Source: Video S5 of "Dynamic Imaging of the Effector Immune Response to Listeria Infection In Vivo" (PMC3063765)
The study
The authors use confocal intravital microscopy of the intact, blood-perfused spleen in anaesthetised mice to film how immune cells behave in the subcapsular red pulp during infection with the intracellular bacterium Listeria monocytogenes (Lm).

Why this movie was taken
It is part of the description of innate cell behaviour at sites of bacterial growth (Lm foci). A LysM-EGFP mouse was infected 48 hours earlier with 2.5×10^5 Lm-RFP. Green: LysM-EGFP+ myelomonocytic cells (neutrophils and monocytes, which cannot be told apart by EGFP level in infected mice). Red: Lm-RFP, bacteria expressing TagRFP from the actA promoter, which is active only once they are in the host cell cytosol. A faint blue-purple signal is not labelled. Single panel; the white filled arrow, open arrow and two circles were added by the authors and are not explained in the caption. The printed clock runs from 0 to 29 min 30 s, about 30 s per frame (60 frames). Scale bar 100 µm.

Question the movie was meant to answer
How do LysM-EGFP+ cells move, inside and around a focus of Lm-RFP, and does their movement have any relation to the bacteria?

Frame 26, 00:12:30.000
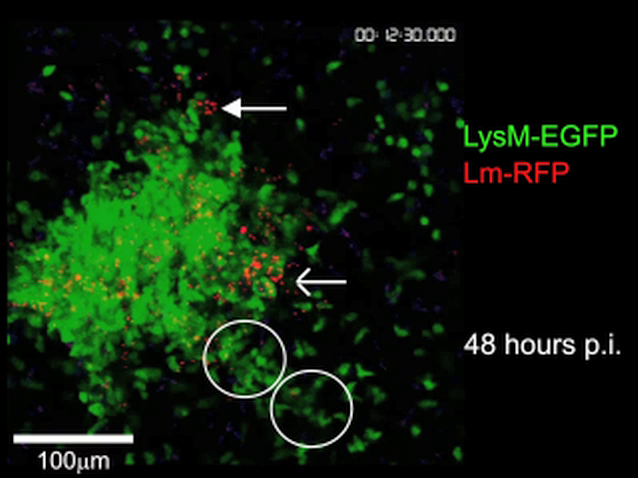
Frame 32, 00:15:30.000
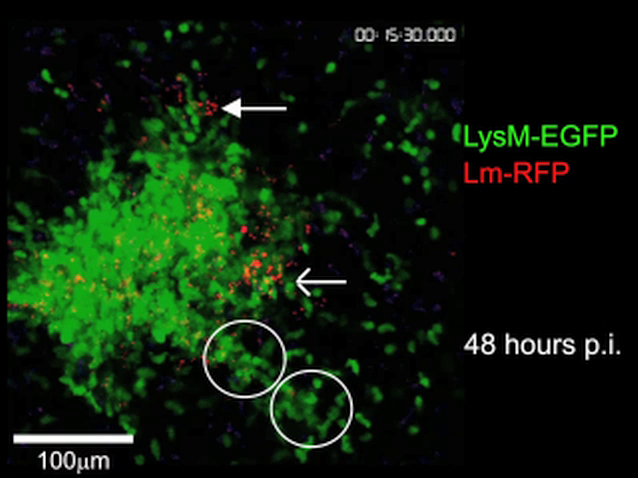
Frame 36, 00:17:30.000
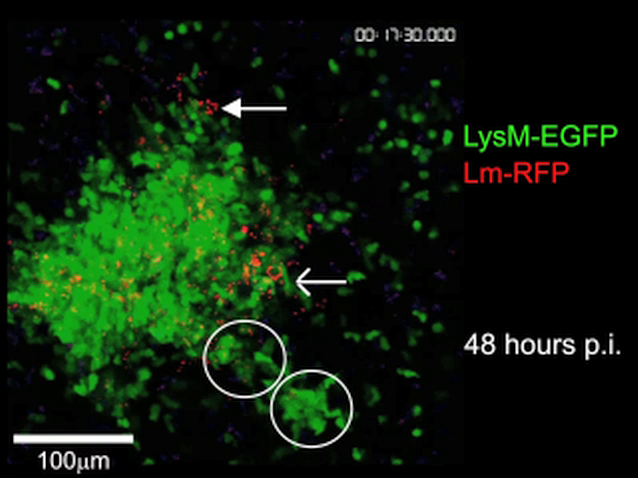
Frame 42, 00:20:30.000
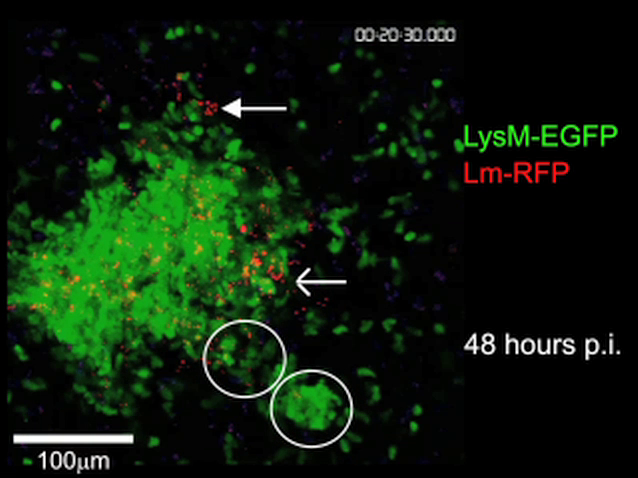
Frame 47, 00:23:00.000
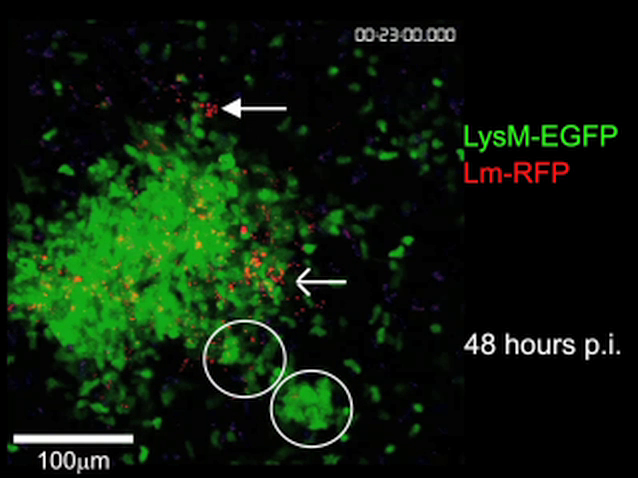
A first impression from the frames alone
A swarm-like cluster forms around dim, immobile EGFP+ profiles rather than on the visible bacteria. Seen: the outer circle gathers no cells for about 10 min although it holds dim, nearly motionless LysM-EGFP+ profiles and a small off-centre Lm-RFP spot. From about 11 min cells collect where the dim profiles lay, and by 17:30 they form a compact cluster about 45 µm wide that holds to about 25 min. Lm-RFP stays at the edge and shows no growth. Known: neutrophil swarms in other tissues can start at damaged or dying cells and be amplified by LTB4. Inference: a host-cell event after a silent period, rather than a rise in bacterial number, may set the start time. Bacteria above or below the plane, or bacteria not expressing actA, remain possible seeds.

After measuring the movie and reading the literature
Satellite immune swarm with an unresolved seed
In one Listeria-infected mouse spleen, a new cluster of defence cells about 44 µm wide formed in about 6 minutes beside the main infection site, at a place holding both a small spot of bacteria and dim cells that hardly move, and the movie cannot tell which of the two, if either, it formed around.

What is missing comes first. Single-cell tracking towards each candidate seed, a matched spatial null, viability, depth and a constitutive bacterial reporter are all absent, so the seed of this cluster is not identified. There is one event.

The cluster itself is real. Green in the outer circle is flat at 11-13 until frame 22, rises from frame 23 (11:00), reaches 63 at frame 35 and about 80 at frame 48. It is 43-45 µm across and persists, smaller, to the end. The field does not drift and no frames repeat. The dim core and tail hardly move, and the mature cluster is centred about 3 µm from the dim centroid and about 14-17 µm from the bacteria.

The statement 'rather than on the visible bacteria' is too strong. Between frames 22 and 24 green on the bacterial spot triples and the spot turns yellow, while the dim core rises only from frame 27. By frame 24, 43% of the area within 8 µm of the bacteria is covered, against 11% near the dim cells and 12% elsewhere. But the opposite claim is also too strong. Only 124 of 516 first-arrival pixels are on the bacteria; their centroid and the best-fit origin of all arrivals fall between the two candidates, nearer the dim core. The arrival measure is biased against the dim cells, and the bacteria lie on the side of the inner cluster.

Counts elsewhere do not decide. Three of 43 red spots outside the dense focus showed a large rise; none of 10 other isolated dim patches formed a separate cluster. The three strongest rises all hold both bacteria and dim immobile profiles.

Neither is sufficient alone: a cell covered the bacteria at frames 4-5 without a swarm. The red area rose early (21 to 38 px), then stayed flat for 6-8 min before onset, so growth just before onset is not seen. Cells loiter outside from about frame 11. The inner cluster shrinks from frame 23, yet inward flow is larger from other sides. Cell death is untested, not refuted.

Four other movies showed no similar event by eye, unmeasured. The authors circled both clusters but, in Figures 3-5 and the passages read, do not describe this event. Pioneer-centred swarms and rerouting between transient clusters are known. This is one new instance of a known kind.

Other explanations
1) An event in or beside the dim profiles (pioneer arrest, death) is the seed. FOR: final centre 3 µm away, origin fit nearer to them, silent period, fading upper arm. AGAINST: no early preference (11% v 12%, a check, a measure biased against them); core stable. Of 10 other isolated immobile dim patches none formed a separate cluster; one, at the focus margin, went from 20 to 42. This 1 site in 11 is no worse a rate than 3 of 43 for red spots, so base rates do not decide. No viability marker. About 0.25.
2) Handover from the inner cluster or general rearrangement. FOR: inner cluster peaks at frames 20-21 and falls clearly from frame 23, when the outer starts. AGAINST: inward flow in frames 21-24 is larger from SE (4.0 µm/min) and NE (2.0) than NW (0.9); flow is not tracking. About 0.15 as main cause.
3) Bacteria out of plane or not expressing actA. Cannot be tested. About 0.1.
4) Drift, focus, splice. Checks are against; under 0.05.

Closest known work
Nearest: PMC8298094 (opened, passages). Zebrafish wound: a non-motile, rounded neutrophil precedes and centres the swarm and is neither apoptotic nor propidium-iodide positive. Same: immobile fluorescent cell at the later centre. Differs: fish wound; here bacteria are also present and the first coverage is strongest on them.
PMC9038224 (opened, passages; review): relay from pioneers, transient clusters, rerouting between clusters in infected mouse tissue (citing Chtanova 2008 and Kienle 2021, not opened), swarms without dying cells. Differs: no Listeria spleen example in the passages read.
PMC4401519 (opened, passages): lymph-node swarms to S. aureus particles and laser damage, with later departure.
PMC5958313 (opened, passages): liver Listeria foci; no satellite swarm in the passages returned.
PMC3063765 (opened, passages): source paper.
PMC7372224, PMC8089477: abstracts only.
Left as new: one timed satellite swarm beside a splenic Listeria focus, at a spot contacted 9 min earlier without a swarm.

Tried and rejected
Drift, repeats and focus. Circle-mask bias: centre unchanged without it. Bacteria as sufficient trigger: 3 of 43 spots rose by 40 or more, and contact at frames 4-5 failed. Dim profiles as sufficient: 0 of 10 others formed a separate cluster. Inner cluster as only source: larger inward flow from other sides. My own first claim that the swarm starts on the bacteria and not the dim cells: withdrawn as too strong, because the origin fit and first-arrival centroid fall between them. The 3 of 3 co-occurrence of rises with bacteria is not evidence for bacteria, since dim immobile profiles are also present in all 3. First red measure over-subtracted green; the replacement still does so at late times.

